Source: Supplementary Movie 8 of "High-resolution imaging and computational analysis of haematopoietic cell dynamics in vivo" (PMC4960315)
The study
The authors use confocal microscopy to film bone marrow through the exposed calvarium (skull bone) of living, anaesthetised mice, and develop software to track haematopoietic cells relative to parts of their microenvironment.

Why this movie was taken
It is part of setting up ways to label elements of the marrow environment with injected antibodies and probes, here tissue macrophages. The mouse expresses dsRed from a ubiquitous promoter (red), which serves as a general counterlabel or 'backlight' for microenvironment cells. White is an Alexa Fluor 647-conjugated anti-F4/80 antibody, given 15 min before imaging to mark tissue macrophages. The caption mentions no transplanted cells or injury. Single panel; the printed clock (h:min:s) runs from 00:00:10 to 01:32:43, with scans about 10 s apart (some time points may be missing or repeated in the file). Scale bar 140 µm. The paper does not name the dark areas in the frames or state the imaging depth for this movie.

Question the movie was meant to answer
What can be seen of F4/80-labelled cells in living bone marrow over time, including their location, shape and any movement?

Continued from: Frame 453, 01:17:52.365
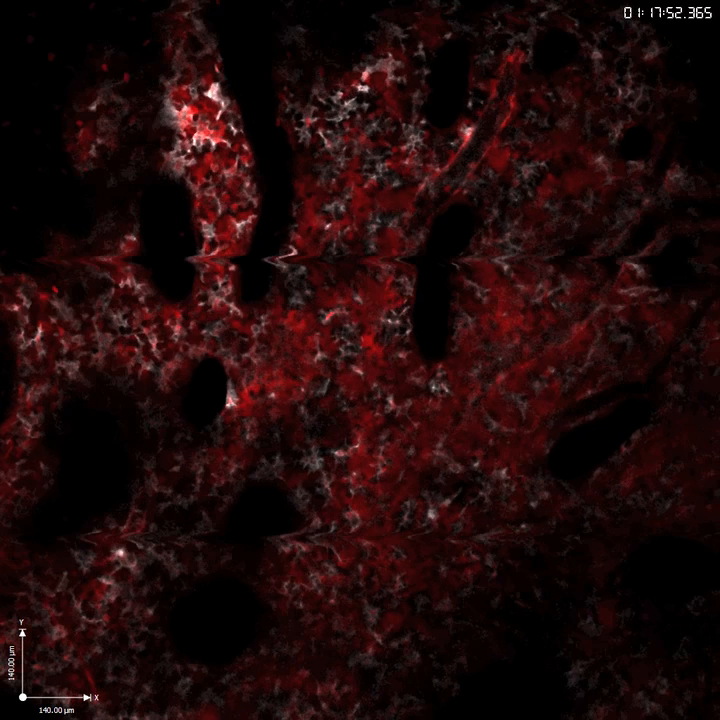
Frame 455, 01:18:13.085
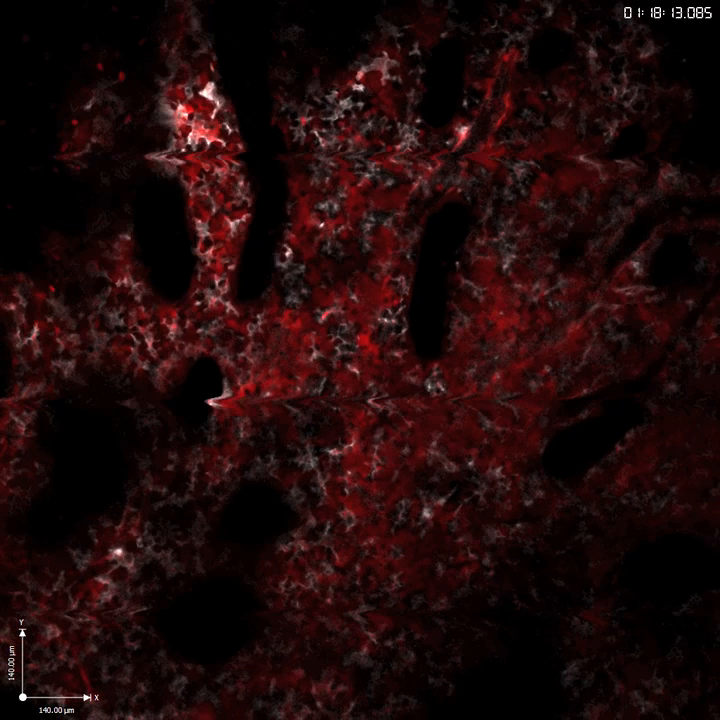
The macrophages stay attached to their neighbourhoods while the tissue jerks more often. The two latest scans carry four and then three jerks, about 2 to 4 seconds apart, against one or two per scan before. Every jerk throws F4/80-positive cells, dsRed-expressing cells and the edges of the bone-like spaces about 20 to 40 µm in the same direction, then lets them return. A repeated, one-directional stroke fits slow, deep breaths or gasps better than random twitching. In anaesthetised mice, breathing is usually faster, so this could mean deepening anaesthesia, but breathing was not recorded.

As the jerks strike different places, the F4/80-positive ring across from the strip becomes compact again, confirming that its chevron was motion. The macrophage against the small oval space is now drawn into a point across that space; it has not extended a process. The marrow also settles roughly another 10 µm to the same side, cells and neighbours together, with no crawling.

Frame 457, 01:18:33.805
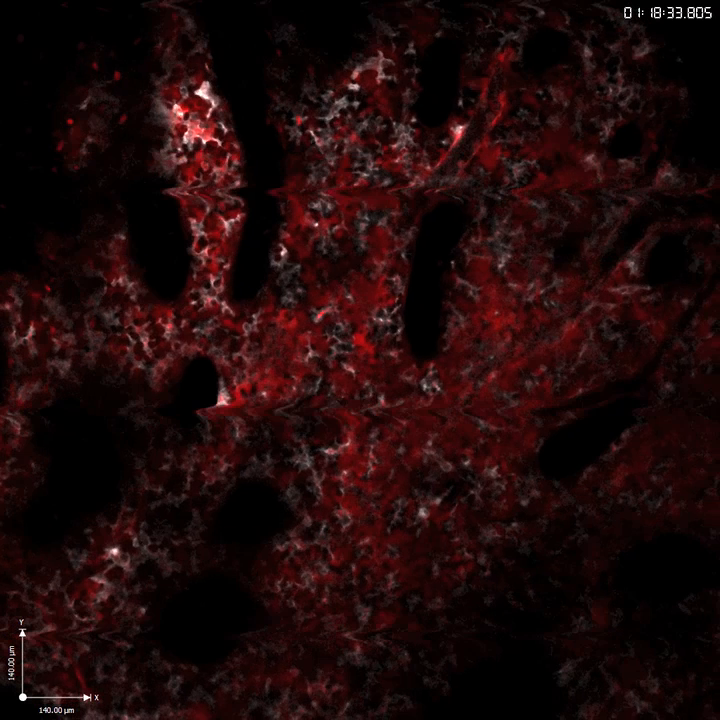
The macrophages keep their sites and branches while the tissue is jerked in an uneven rhythm. Successive jerks stretch to about 4 to 5 seconds apart, then return to about 3, so the latest scan carries four, counting one at its very start. Breathing that slows and quickens, as can happen when anaesthesia or airway resistance changes, would produce this. It remains a guess, since breathing was not recorded.

The F4/80-positive macrophage against the small oval space gives a useful test. It regains a compact outline in the scan whose jerks miss it, then tissue just below it is drawn out as a jerk passes there, confirming passive distortion. The vessel's walls likewise become clearer where the previous jerk had broken them up, with no sign of vessel remodelling. The marrow settles about 10 µm further to the same side, macrophages, dsRed-expressing neighbours and bone-like edges together, so no cell crawls. Because marrow and bone move as one and the line-by-line scan turns that motion into apparent shear, the jerks do not show that cell contacts are being strained.

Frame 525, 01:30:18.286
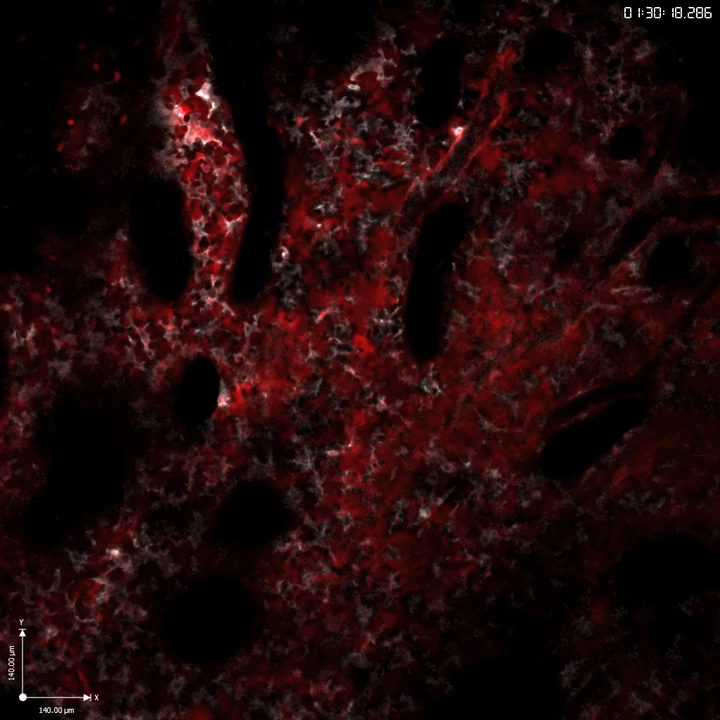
The macrophages come through the jerking with their territories intact, and the tissue holding them goes quiet. The last large jerk comes at about 01:18:55. F4/80-positive cells against the small oval space and in the lower marrow keep their sites, and the ring across the bone-like space from the strip stays compact, so neither the attachments nor the overall branch layout is visibly lost.

The mouse is very probably still breathing and its blood is still flowing. As the jerks end, a small rhythmic nudge of about 3 µm shows every 1.3 to 1.4 seconds, fades below 1 µm, then returns by about 01:28 at roughly 1.6-second intervals. dsRed-positive cells continue to flash through the vessel lumen for single scans. A passing bout of gasps giving way to shallow, slower breathing fits this best, though breathing was not recorded.

The marrow keeps nearly 40 µm of its sideways offset and recoils only slightly, probably because the head or mount settled in a new position. The plane now best matches that seen near 01:12, before the last depth shift, so slow drift can explain the changed look of the strip's mesh and vessel walls.

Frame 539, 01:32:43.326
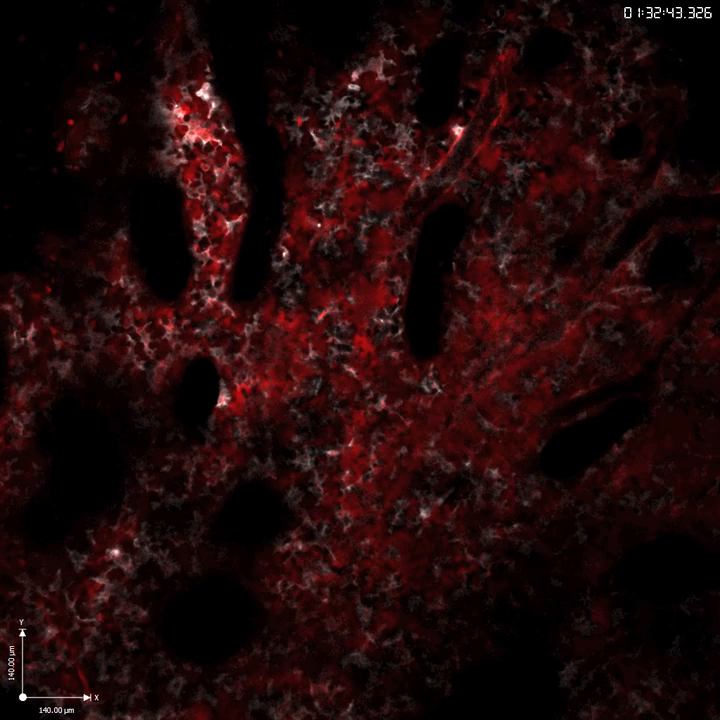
The resident macrophages do not visibly change over these last two and a half minutes. F4/80-positive cells beside the small oval space, against the vessel wall and in the lower marrow keep their places and branches, and the mesh still encloses dsRed-positive cells in the strip. No large jerks return, but the whole tissue is nudged by up to about 2 µm every 1.6 seconds, probably by slow breathing; the interval was nearer 1.2 seconds half an hour into the movie.

Across the movie, the F4/80-positive cells are widespread, mostly branched and apparently sessile, a form suited to supporting or clearing neighbours by contact. Their branches remain outlined nearly two hours after antibody injection, although F4/80 signal has fallen by about a third, against a tenth for dsRed. The even decline suggests bleaching or loss of label more than uptake by particular cells. The depth resets return to earlier planes, and there the main branches match while finer detail agrees less with time, so slow local rearrangement is possible. Tilt and drift prevent a firm answer for fine tips, and no engulfment was seen.

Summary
Resident macrophages form a branched network through calvarial marrow, their F4/80-positive processes threading between dsRed-expressing cells. In other studies, such macrophages clear dying cells and expelled red-cell nuclei and support blood formation by contact. Here they stayed put: cells beside the small oval space and in the lower marrow kept their sites from 00:00:10 to 01:32:43, and no cell body could be followed crawling. Blood kept flowing past them, as dsRed-positive cells flashed through vessel lumens for single scans until the end.

Most apparent change came from the plane moving. It drifted slowly through depth and was abruptly returned to earlier levels near 00:30:44 and 01:00:05, and more modestly near 01:12:41, as refocusing would do. From about 01:17:10 to 01:18:55, brief jerks, often 2 to 5 seconds apart, displaced cells and bone-like edges together and left the marrow nearly 40 µm to one side. Gasps are a plausible cause, because a smaller, breathing-like rhythm, lengthening from about 1.2 to 1.6 seconds, was detectable before and after; breathing itself was not recorded. F4/80 signal fell by about a third while dsRed fell by a tenth. A VE-cadherin label in a companion movie fades similarly, so bleaching or general label loss is likelier than macrophage uptake.

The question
The movie answers it partly. It is clear for location and shape: F4/80-positive cells are widespread, mostly branched, interspersed with dsRed-positive cells, and also found beside bone-like spaces and a perfused vessel (00:00:10, 01:12:00). Movement is clear only for bodies: comparing 00:11:54, 00:30:54, 01:00:15 and 01:17:10, at closely matched depths, recognisable cells keep their neighbours and main branches. The jerk at 01:17:52 shows displacement of tissue, not migration. At matched depth, finer detail agrees less after an hour than after 20 minutes, in both markers, so slow local rearrangement is possible; imperfect matching of depth or tilt could also contribute. Whether fine tips extend, retract or engulf anything stays unanswered, and rare mobile cells cannot be excluded.

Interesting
First, F4/80-positive branches in the dense strip enclose individual dsRed-positive cells, and a cup across the bone-like space looks closed into a ring around a cell-sized space by about 01:12:00. This could be a nursing arrangement such as erythroblastic islands. The close packing is fairly certain; that identity, and real closure of the cup, are guesses. Co-labelling with CD71 and Ter119 in repeated z-stacks would test it, and macrophage depletion would test its function.

Second, an intense F4/80-positive patch lies against the wall of a vessel carrying blood cells at 01:12:00 and 01:32:43. It may be a perivascular macrophage sampling blood. Its position is moderately certain, because depth changes its appearance; its function is unknown. Injected fluorescent dextran with an endothelial label would show contact and uptake.

Third, small dsRed-positive bodies without clear F4/80 appear in the unlabelled region beyond the strip whenever the plane drifts out of marrow there. About three-quarters of those seen at 00:29:52 return to the same spots by 00:59:54, so they are fixed. Osteocytes in bone are likely, at moderate to good confidence; in a companion movie a bone probe outlines similar smooth-edged spaces. Second-harmonic imaging of collagen and a Dmp1 or Sost reporter would distinguish them from marrow or surface cells.

